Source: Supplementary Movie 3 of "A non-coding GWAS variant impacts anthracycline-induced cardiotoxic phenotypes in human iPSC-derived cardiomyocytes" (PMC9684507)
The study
The authors use cardiomyocytes made from human induced pluripotent stem cells to ask whether a non-coding single-letter DNA variant, rs28714259 (G is the major allele, A the risk allele), affects how heart muscle cells respond to the cancer drug doxorubicin, with or without pretreatment with the glucocorticoid dexamethasone.

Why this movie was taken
It is one of six representative movies covering two genotypes (G/G and A/A) in three conditions: control, doxorubicin, and dexamethasone then doxorubicin. This one shows G/G cells given 100 nM dexamethasone for 24 h, then 1 µM doxorubicin for 24 h. It is a single panel of a plated cardiomyocyte layer, filmed live at 37 °C and 5% CO2 in 10x phase contrast; there is no fluorescent marker. The methods state acquisition at 5 ms intervals for 15 s per field, converted to movies of 12 frames per second. How the 301 frames of this file map onto real time is unsure. No clock or scale bar is printed.

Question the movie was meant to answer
Do the cells contract in this condition, and if so, how large and how frequent are the contractions?

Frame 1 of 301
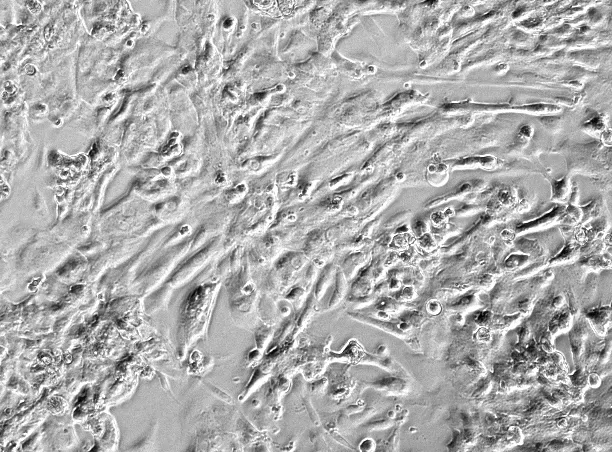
These human cardiomyocytes form a patchy but still connected layer whose ability to beat cannot be judged from one still frame. Cardiomyocytes of this kind are immature and normally pace themselves: each action potential opens L-type calcium channels, the calcium entering triggers more release from the sarcoplasmic reticulum through ryanodine receptors, and sarcomeres shorten until SERCA and the sodium-calcium exchanger clear it. Gap junctions pass the excitation between neighbours, so a joined sheet can beat as a unit.

Doxorubicin threatens this machinery by trapping topoisomerase IIβ on DNA and by damaging mitochondria, while dexamethasone activates the glucocorticoid receptor, which changes transcription. The experiment asks whether G/G cells given dexamethasone first still contract after doxorubicin, and how strongly and how often.

Many cells remain spread and attached, with elongated, roughly parallel cells forming bands across the centre that could transmit force and excitation. Bare substrate separates some groups, and rounded, phase-bright cells and granular clumps lie among them, especially in the lower right. These are probably dying or detaching cells, consistent with drug injury, though uneven plating or debris from differentiation could look similar. Without a viability marker or the control, the loss cannot be assigned to doxorubicin.

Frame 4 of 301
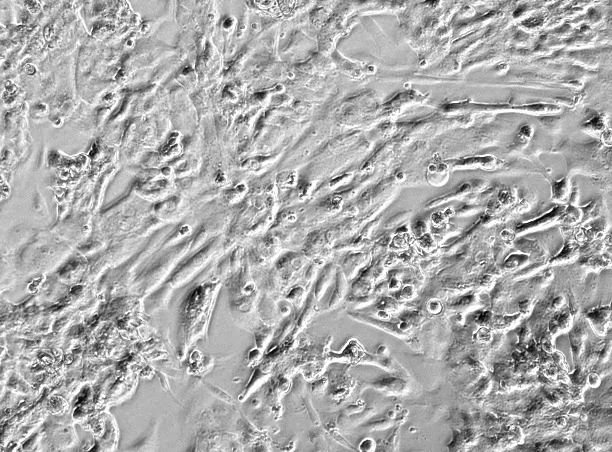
The cardiomyocytes begin a contraction here, and it involves most of the connected layer rather than the dense patches alone. The crowded cells beside the narrow gap in the lower right-hand patch, and the tissue at the upper left, have started to shift by frame 2. The aligned central cells make most of their move just before frame 4, and by then nearly all the joined tissue is close to full excursion. The rounded cells lying on the right-hand patch are carried along, by about one-twentieth of their own diameter. The spread cells in the sparse lower middle stay still, and neighbouring regions move in different directions, so movement of the whole dish or a focus change is a poor explanation.

Such an abrupt change is too fast for migration or cell death if the frames are fractions of a second apart, and it fits sarcomeres shortening after a calcium rise. The apparent pause at frame 3 is only a repeated picture. The central bands move less than the dense patches and may be shortening weakly or simply being pulled. Relaxation back to the starting shape would confirm a beat; this single movement gives no rate.

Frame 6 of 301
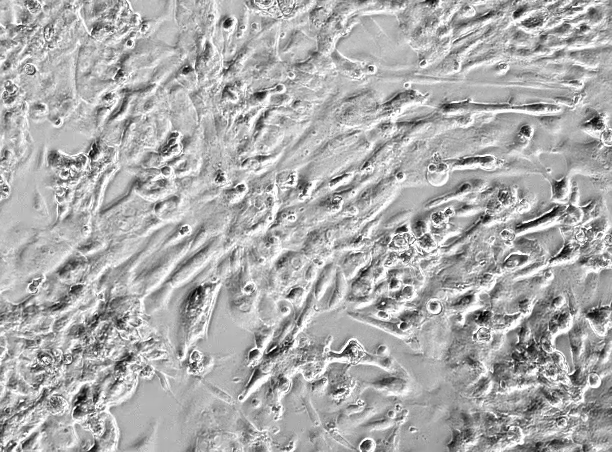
The cardiomyocytes are now relaxing, and the crowded cells beside the narrow gap are furthest ahead. They give up a little of their displacement at first and then most of it by the current frame, when only about a quarter remains. The left-hand patch is about halfway back, with its drawn-together cluster separating into more distinct outlines, while the aligned central cells still keep about two-thirds of theirs. The bright round cell just below the gap travels back with the patch, so it rides on beating tissue.

Return toward the outline of frame 1 means that SERCA and the sodium-calcium exchanger are probably lowering cytosolic calcium, cross-bridges are detaching, and stretched neighbours and matrix are pulling the cells back. The staggered return could reflect earlier activation of the right-hand patch, faster calcium removal there, or a different mechanical load. Movement of well-separated regions in the same short interval fits shared excitation through gap junctions, but in a single beat independent regions could coincide by chance.

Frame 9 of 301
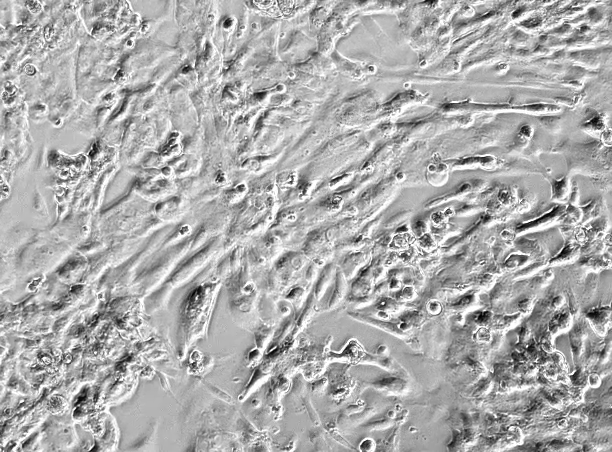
The cardiomyocytes finish their return in this interval, so the layer has gone through one contraction and relaxation. The aligned central cells cover most of their remaining distance just before frame 9 and reach their starting position. The crowded cells beside the narrow gap do more than return: they pass their resting position and by the current frame sit on the other side of it, by about a third of their excursion.

That overshoot probably arises because these cells relaxed early and were then stretched by neighbours that were still shortened, or because elastic tissue recoiled. Either way the patch and its surroundings pull on each other. Cytosolic calcium should be nearing its resting level, few cross-bridges should remain attached, and titin and the matrix should be restoring the last of the length. Doxorubicin at the same dose and duration slowed relengthening in isolated mouse cardiomyocytes (PMC7033739), but one relaxation without a control cannot show whether that happens here. A second movement from this outline would give the first beat interval.

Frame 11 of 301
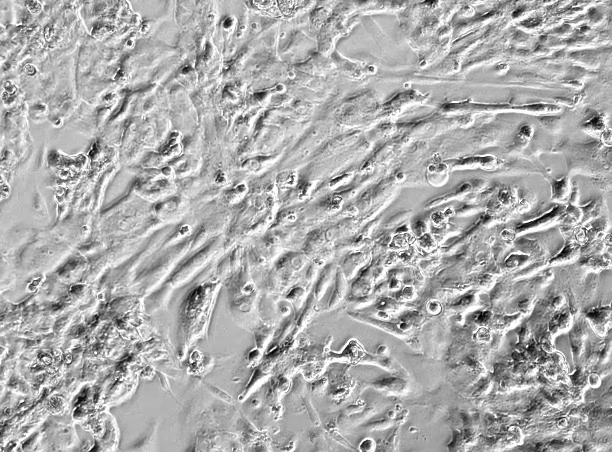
The cardiomyocytes settle and come to rest in this interval. The crowded cells beside the narrow gap make up most of their overshoot by frame 10 and then hold the same outline to the current frame; the left-hand patch and the aligned central cells stay at their starting positions. Ongoing slow relaxation is therefore unlikely, because cells still lengthening should keep drifting in one direction.

The pause is best read as diastole, with the membrane probably drifting back toward threshold through pacemaker and calcium currents while SERCA keeps the sarcoplasmic reticulum loaded for the next release. A steady residual tension from incompletely cleared calcium would look just as still, so phase contrast alone cannot show that the cells are fully relaxed. The length of this rest will set the beat interval only when a second contraction starts, and none has yet.

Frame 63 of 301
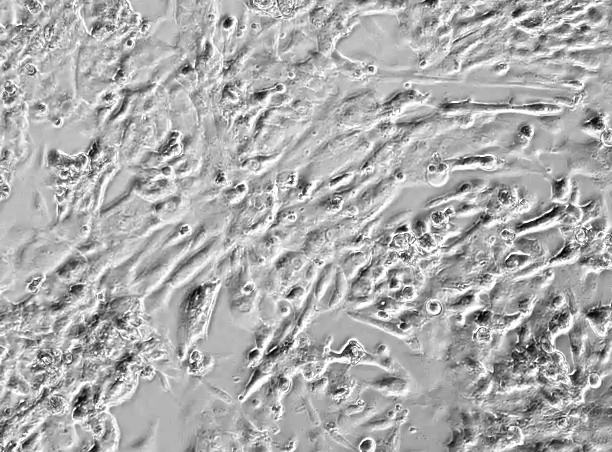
The cardiomyocytes have beaten five more times since frame 11, and the layer's organisation is unchanged. In the latest cycle the crowded cells beside the narrow gap shift, pass slightly beyond their resting position on the way back, and are at rest again at the current frame. Recovery to the same outline supports the reading of contraction followed by relaxation, repeated with calcium release and removal each time, with no build-up of lasting shortening.

Beats start about 10 frames apart in this stretch, which would mean roughly 70 beats per minute if the movie plays at 12 frames per second in real time, or nearer 120 if all 301 frames cover 15 s, so the rate stays provisional. The movement is small but widespread. The aligned central cells shift on every beat, with less excursion than the dense patches, and the rounded cells on the patches ride with the tissue beneath them. The spread cells in the sparse lower middle do not join in.

No cell clearly rounds up or detaches, as expected over seconds when drug injury takes hours. Function is therefore present after doxorubicin, but crediting dexamethasone needs the doxorubicin-only comparison.

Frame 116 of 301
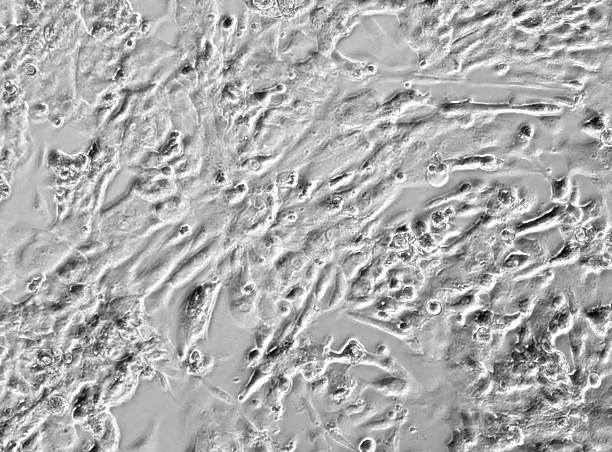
The cardiomyocytes beat five more times by this frame, with no visible loss of tissue or of movement since frame 63. The crowded cells beside the narrow gap again deform, overshoot a little as they relax, and return to the same resting outline. Intervals between beats vary only from about 9 to 12 frames. Shortening and relaxation together fill more than half of each cycle, with the tissue beyond half of its full excursion for four or five frames, and full rest lasts only about three or four. Rest is therefore a modest part of the cycle, and filling of the sarcoplasmic reticulum must be completed in that time.

The narrow range of intervals suggests stable pacemaking, and the return to the same outline argues against shortening building up from beat to beat, as might happen if calcium removal were failing. A constant residual tension would remain invisible here. The aligned central cells and the rounded cells on the patches move in time with the rest; whether the central cells shorten or are pulled is not shown. Whether dexamethasone helped to keep this activity cannot be judged from this condition alone.

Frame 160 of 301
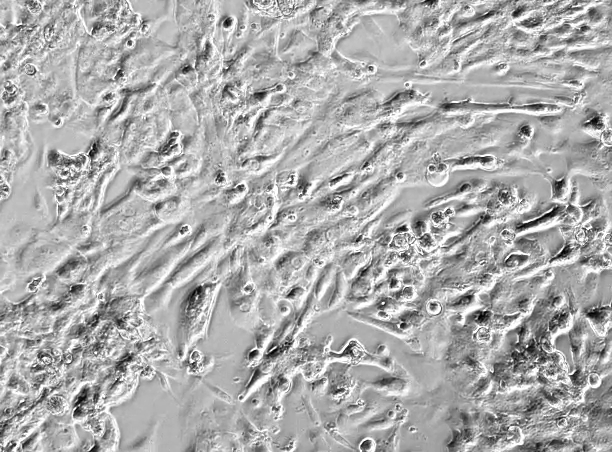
The cardiomyocytes keep beating with no visible change in the state of the tissue. Four beats fall between frames 116 and 160, and the excursion of the layer stays about the same. The crowded cells beside the narrow gap are again at rest just before the next beat, with their scalloped edge where it was at frame 116. Both frames catch the same phase of the cycle, so lasting shortening or loss of attachment is not evident.

Continued contraction and recovery implies that these cells still have enough ATP for myosin, SERCA and the sodium-potassium pump, despite doxorubicin's known mitochondrial toxicity. It does not show that their mitochondria are uninjured.

The small excursion could reflect immature sarcomeres, stiff attachments or partial drug injury, and only untreated cells can show which. Contraction is present in this condition; whether it was protected is a separate question.

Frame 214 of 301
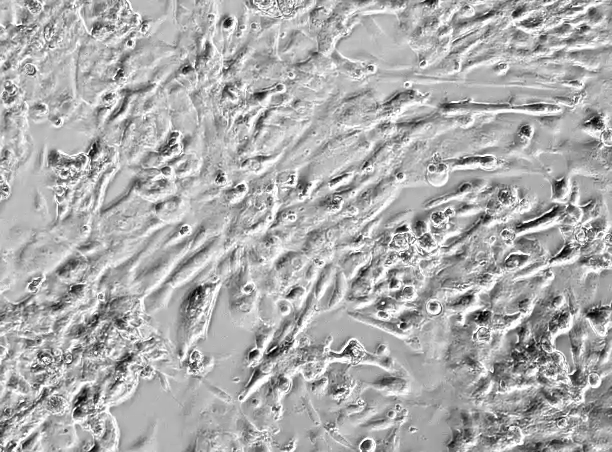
The cardiomyocytes are still contracting, and the tissue has not visibly changed since frame 160. In the latest cycle the crowded cells beside the narrow gap stay displaced for about four frames, relax quickly, overshoot their resting position for two or three frames, and are still only for the last two frames before the next beat. Relaxation finishes before the next excitation, so calcium removal probably does too, but with little time to spare.

Five beats fall in this interval, each about 11 frames after the last, with no early or missed beat and no growing contracture. The aligned central cells shift with every beat and, unlike the patch, return without overshooting. This fits a dense patch that relaxes first and is then stretched by slower neighbours. The spread cells in the sparse lower middle remain still. The small movement is a stable feature over these seconds, but whether drug injury limits it needs the control.

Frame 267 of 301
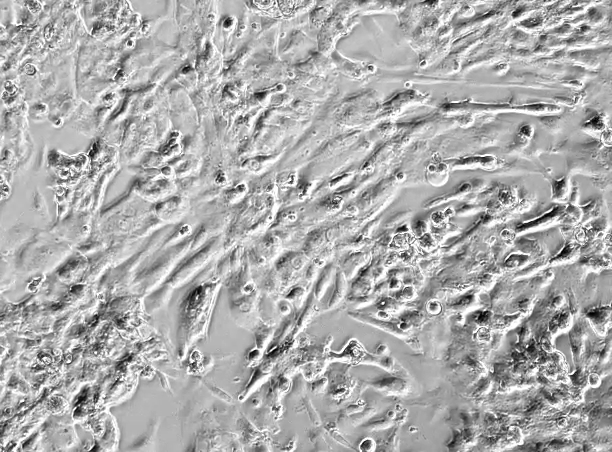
The cardiomyocytes beat five more times by this frame, and the layer is visibly unchanged since frame 214. In the latest cycle the crowded cells beside the narrow gap shift, overshoot, and come back to the same resting outline. The rounded cells remain attached and ride with the tissue under them, and the aligned central cells move in time with the patches over a smaller distance.

The repeat interval helps limit the time scale. If each frame were 5 ms, a beat would last only about 55 ms, shorter than the action potential alone in human cardiomyocytes, which usually lasts hundreds of milliseconds. The frames must therefore be spaced more widely, and rates near 70 or 110 beats per minute both remain physiologically possible.

These G/G cells therefore contract repeatedly, with a small excursion across most of the connected layer. Whether dexamethasone explains that activity still needs the matched doxorubicin-only and control movies.

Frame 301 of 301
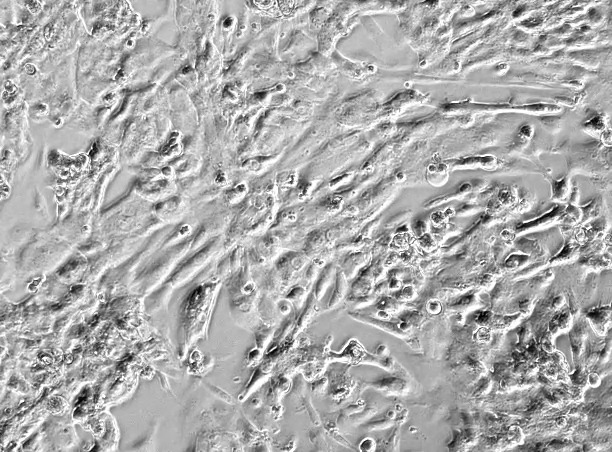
The cardiomyocytes are starting another contraction as the movie ends. The crowded cells beside the narrow gap are already about halfway to full displacement and the left-hand patch has begun to move, while the aligned central cells are still near rest. This explains why the scalloped edge and some rounded outlines in the left-hand patch differ from frame 267, which was a resting frame; two frames earlier, the tissue was back near its resting outline. The difference is a beat under way, not a lasting change. The right-hand patch moves first and the central cells follow, as in the first beat.

Three complete beats fall since frame 267, making 28 in the whole movie, with a twenty-ninth beginning. Pacemaking, calcium cycling and cross-bridge turnover therefore continue throughout.

For the study's question, these G/G cells do contract after dexamethasone and doxorubicin, regularly and frequently, with small excursion. Protection by dexamethasone, or an effect of genotype, can be judged only against the other conditions.

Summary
These human cardiomyocytes pace themselves. An action potential lets calcium in, the sarcoplasmic reticulum releases more, sarcomeres shorten, and calcium removal lets them relax. Phase contrast shows only the resulting deformation.

The first beat begins by frame 2, is near full excursion across the connected layer at frame 4, and has ended by frame 10. There are 28 complete beats, about 10.6 frames apart (range about 9–12), with none missed, and a twenty-ninth starts at frame 301. Excursion varies by only about 5% between beats and does not decline. Tissue is displaced for roughly 60% of each cycle, so rest is short.

Movement is largest in the dense patches and smaller in the aligned central cells. The sparse spread cells in the lower middle do not join in. Resting positions recur, arguing against growing contracture. The 24 h drug responses preceded filming, so the movie samples their outcome.

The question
G/G cells clearly contract after dexamethasone and doxorubicin. One beat per 10.6 frames means about 68 per minute at 12 frames per second in real time, or about 113 if the file spans 15 s; a 5 ms spacing is impossible. Excursions are small, about one-twentieth of a rounded cell's diameter in the patches, yet similar to those in the matched control movie, so small movement alone does not show injury.

If all the movies share the 12 frames per second time scale, the G/G control beats at about 29 per minute, doxorubicin alone at about 101 with uneven intervals, and this condition at about 68 with even intervals. If each file spans 15 s, the two drug-treated fields differ little in rate, but the evenness remains. This fits partial protection of rhythm by dexamethasone, from one field per condition. Genotype cannot be judged from this movie.

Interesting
The right-hand patch and the upper-left tissue lead the aligned central cells on all 28 beats, by about half a frame on average. Such repeated order makes chance coincidence implausible and suggests shared excitation, probably through gap junctions, though neighbours also pull on each other. Calcium imaging with a gap-junction blocker, then a myosin inhibitor, would separate electrical from mechanical coupling.

The cells beside the gap overshoot their resting position on every beat, while the central cells are still returning. I am confident of the overshoot; stretching by slower neighbours is a guess. Calcium transients and traction force, measured together, would test it.

The sparse lower-middle cells stay still beside beating tissue. They could be non-cardiomyocytes, injured cardiomyocytes or uncoupled cells. One granule-filled cell or clump there shifts irregularly, without the beat. Stillness is fairly certain; identity is not. Staining for troponin T, vimentin and viability after filming would help.

